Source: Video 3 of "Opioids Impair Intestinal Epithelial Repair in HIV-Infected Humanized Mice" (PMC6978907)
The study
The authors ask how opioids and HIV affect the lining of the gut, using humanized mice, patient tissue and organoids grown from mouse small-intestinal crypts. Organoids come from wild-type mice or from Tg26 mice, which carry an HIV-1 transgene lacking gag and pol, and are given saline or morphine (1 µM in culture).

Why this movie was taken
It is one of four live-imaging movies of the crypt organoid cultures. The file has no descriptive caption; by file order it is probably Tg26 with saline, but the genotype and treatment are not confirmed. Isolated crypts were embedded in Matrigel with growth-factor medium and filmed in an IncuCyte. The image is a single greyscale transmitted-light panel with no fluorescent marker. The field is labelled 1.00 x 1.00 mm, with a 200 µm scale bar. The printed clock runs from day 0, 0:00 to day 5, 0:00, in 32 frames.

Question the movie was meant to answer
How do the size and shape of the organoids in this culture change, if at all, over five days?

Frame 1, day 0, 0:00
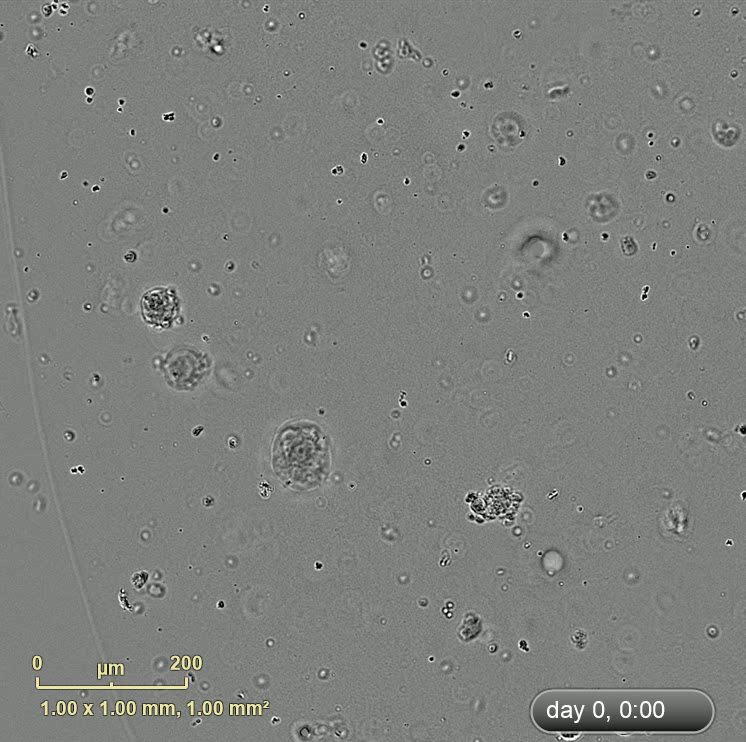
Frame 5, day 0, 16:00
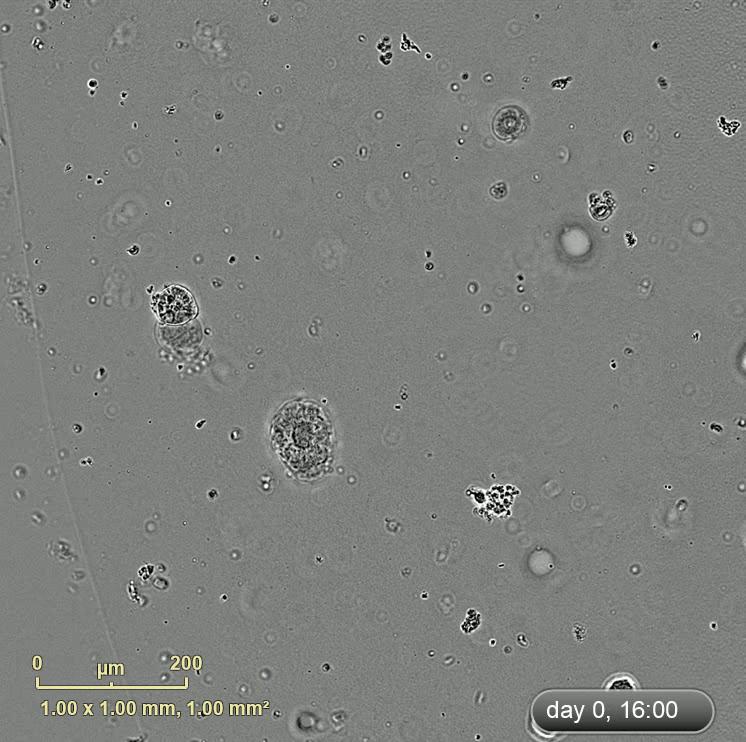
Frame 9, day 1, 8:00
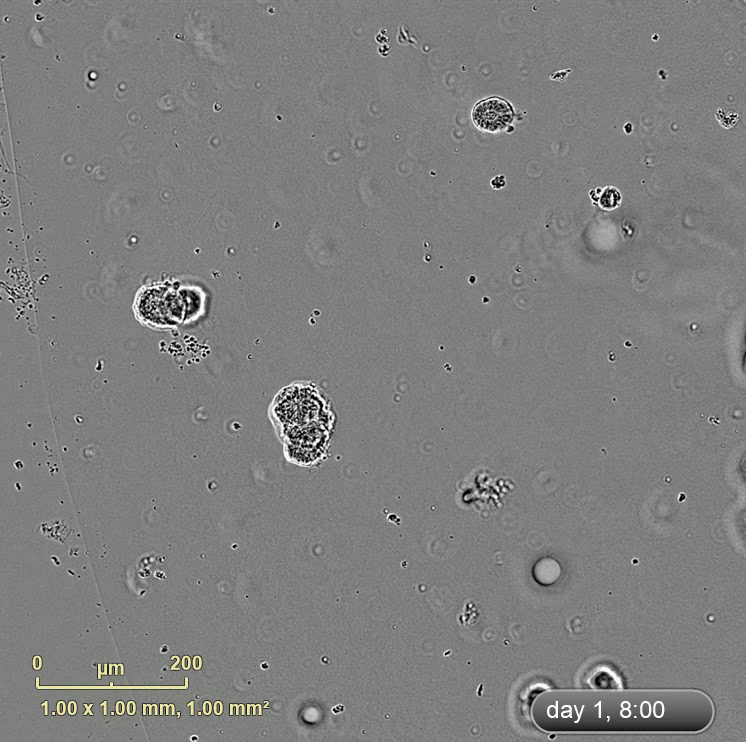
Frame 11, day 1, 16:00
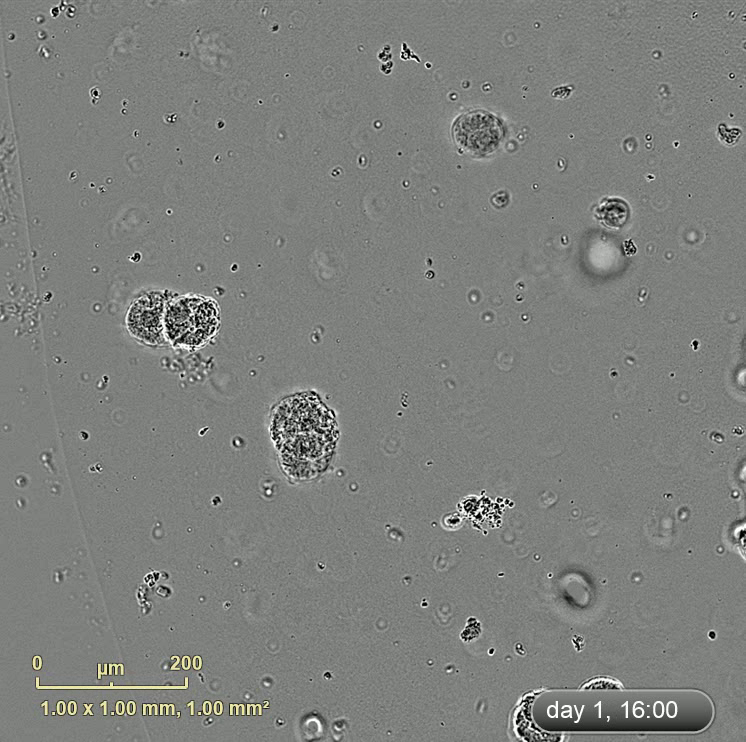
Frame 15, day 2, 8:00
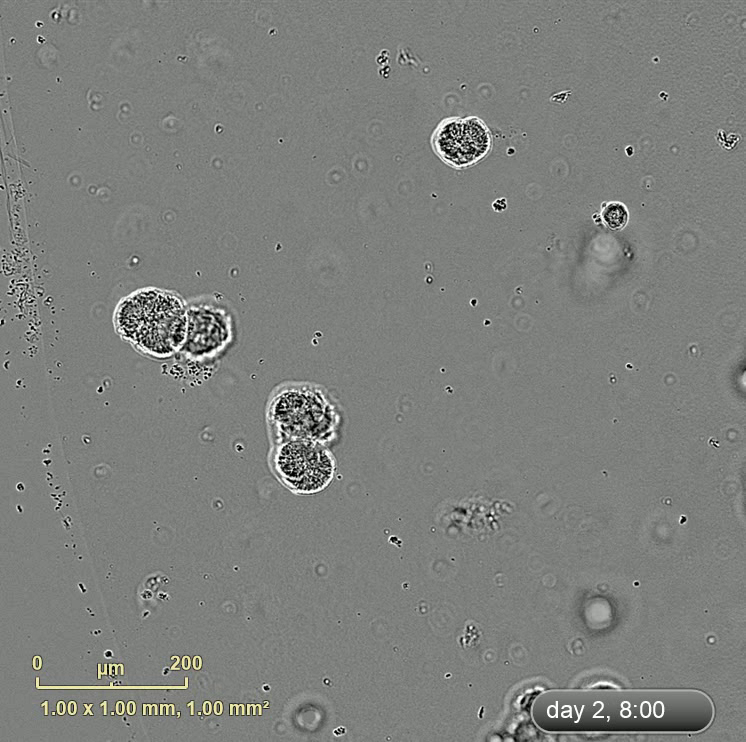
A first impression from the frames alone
A sphere at another depth moves steadily toward a stationary small body, then stops beside it. Seen: over about the first 28 h the pale sphere shifts in one direction by very roughly 80-90 µm (estimated from the contact sheets). It ends almost directly below the small rough body, then its position barely changes through day 1, 20:00. The small body and a nearby speck stay nearly still, so whole-field drift does not explain it. The notes do not describe this. Known: epithelial aggregates can sense neighbours through strained collagen-rich matrix or secreted factors. Inference: with the touching pair, this would be a second approach ending in arrest at a neighbour, so organoids may find each other instead of meeting by chance. Gel flow at that depth, sinking, or two bodies merely lining up in projection are strong alternatives.

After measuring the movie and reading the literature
Young gut organoids creep, not clearly toward neighbours
A young gut organoid lying out of focus slid about 80 µm past stationary debris in its gel in about a day and then stopped, but across four movies only 8 of 16 moving bodies headed toward their nearest neighbour, which is what chance would give.

What could not be tested comes first: depth, what drives the motion and what stops it. There are no z-stacks, beads or inhibitors.

The pale sphere at the upper right is a living organoid out of the main focal plane; it becomes lobed on days 2 to 3. After registration to debris, its centre moves about 80 µm to the right between 4 h and 32 h, about 3 µm/h, and then stays within a few pixels until 48 h. In frames 1 and 8 the focus lies nearer the sphere. Between them, 13 of 13 specks around it share one shift, within 3 pixels, while the sphere crosses about 59 pixels. The motion is real. Gel flow confined to the sphere's exact depth is not fully excluded, and one measurement leans that way: far-left windows shift by up to 8 pixels in that frame pair.

The sphere does not aim at the small body. It travels 39° off that line and ends below it; projected distance falls from 95 to 60 µm.

Do organoids find each other in general? I read the start and end of 16 moving bodies in four movies. Eight headed toward the nearest neighbour and eight away (mean cosine 0.04, p = 0.40). Six lay within 45°, where chance gives four (p = 0.19). Without the two cases that raised the idea, it is 6 of 14. The test is small, hand-read and limited to bodies picked because they moved. Several in Video 4 share a heading.

Some results lean toward attraction. The second out-of-focus sphere first went left, then turned and closed on an organoid from 189 to 128 µm. One body in Video 2 headed within 4° of its nearest body, from far away. Of three bodies starting within 100 µm of a neighbour, two headed toward it, but these are the two seed cases; the third moved away. Short-range attraction therefore stays open but has no independent support.

Stopping before lobing is seen in one of two spheres. The second was still moving at frame 15, after which my tracking fails.

The source paper reports area, villi formation, Ki-67 and Notch blots, not movement; Supplementary Figure 9 could not be viewed. Migration and fusion of intestinal organoids in Matrigel are already published in chicken, and migration of a mouse pancreas cluster before rounding. What is left is a slower example in mouse crypt culture.

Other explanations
1. Neighbour-sensing approach and arrest (about 10%). For: closing distance, stop beside the body, 6 of 16 within 45°, 2 of 3 close starters. Against: 39° off target, passes below it; 8 of 16 overall; excess vanishes without the two seed cases. 2. Local gel flow at the sphere's exact depth (about 10%). For: depth unmeasured; shared heading in Video 4; up to 8 px shift at the far left in frames 1 v 8. Against: 13 of 13 nearby specks move together within 3 px; the two spheres move in opposite horizontal directions at first. 3. Sinking, drift or focus parallax (about 5%). Against: lateral, lasts 28 h, survives registration. 4. For the stop only: contact with the small body or the speck beside it, or the change to budding. Neither can be decided; depths cannot be compared.

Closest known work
PMC6514079 (opened), the nearest: chicken embryo intestinal organoids in Matrigel; about 10% migrate at 10-20 µm/h, 144-458 µm in 24 h, from the first hours; they collide and fuse; migration later becomes occasional. Same: intestinal bodies travel through Matrigel early. Differs: chicken with some mesenchymal cells, faster, fuses. PMC7903752 (opened): a mouse pancreas cluster migrates about 250 µm in about 25 h before rounding up. Same: early migration. Differs: organ, speed. Left as new: only a slower example (about 3 µm/h) in mouse small-intestinal crypt culture. Sebrell 2018 and Sachs 2017 seen only as citations, not opened. No paper on attraction between organoids was found in searches 27, 28, 32, which is not proof of absence.

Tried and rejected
Drift: removed by registration. Gel flow: speck matching near the sphere in the nearer plane, 13 of 13 static; full-field soft-frame matching gave few good windows and up to 8 px residual at the left. My first heading table counted the second sphere twice (9 of 17, p = 0.28; 7 of 17 within 45°, p = 0.11); replaced by one entry per body. My earlier statement that the second sphere stopped with nothing near it before budding is withdrawn: it was closing on an organoid, and its stop is not measured. Automatic tracking failed for that sphere after frame 10 in a check and at frames 19-20 in a check, and for bodies leaving their debris. Some bodies hardly moved, such as Video 1 'TR' and 'bot' and Video 2 'bl' (6-10 µm net), so the test covers selected movers, not all bodies. A check was a script error.

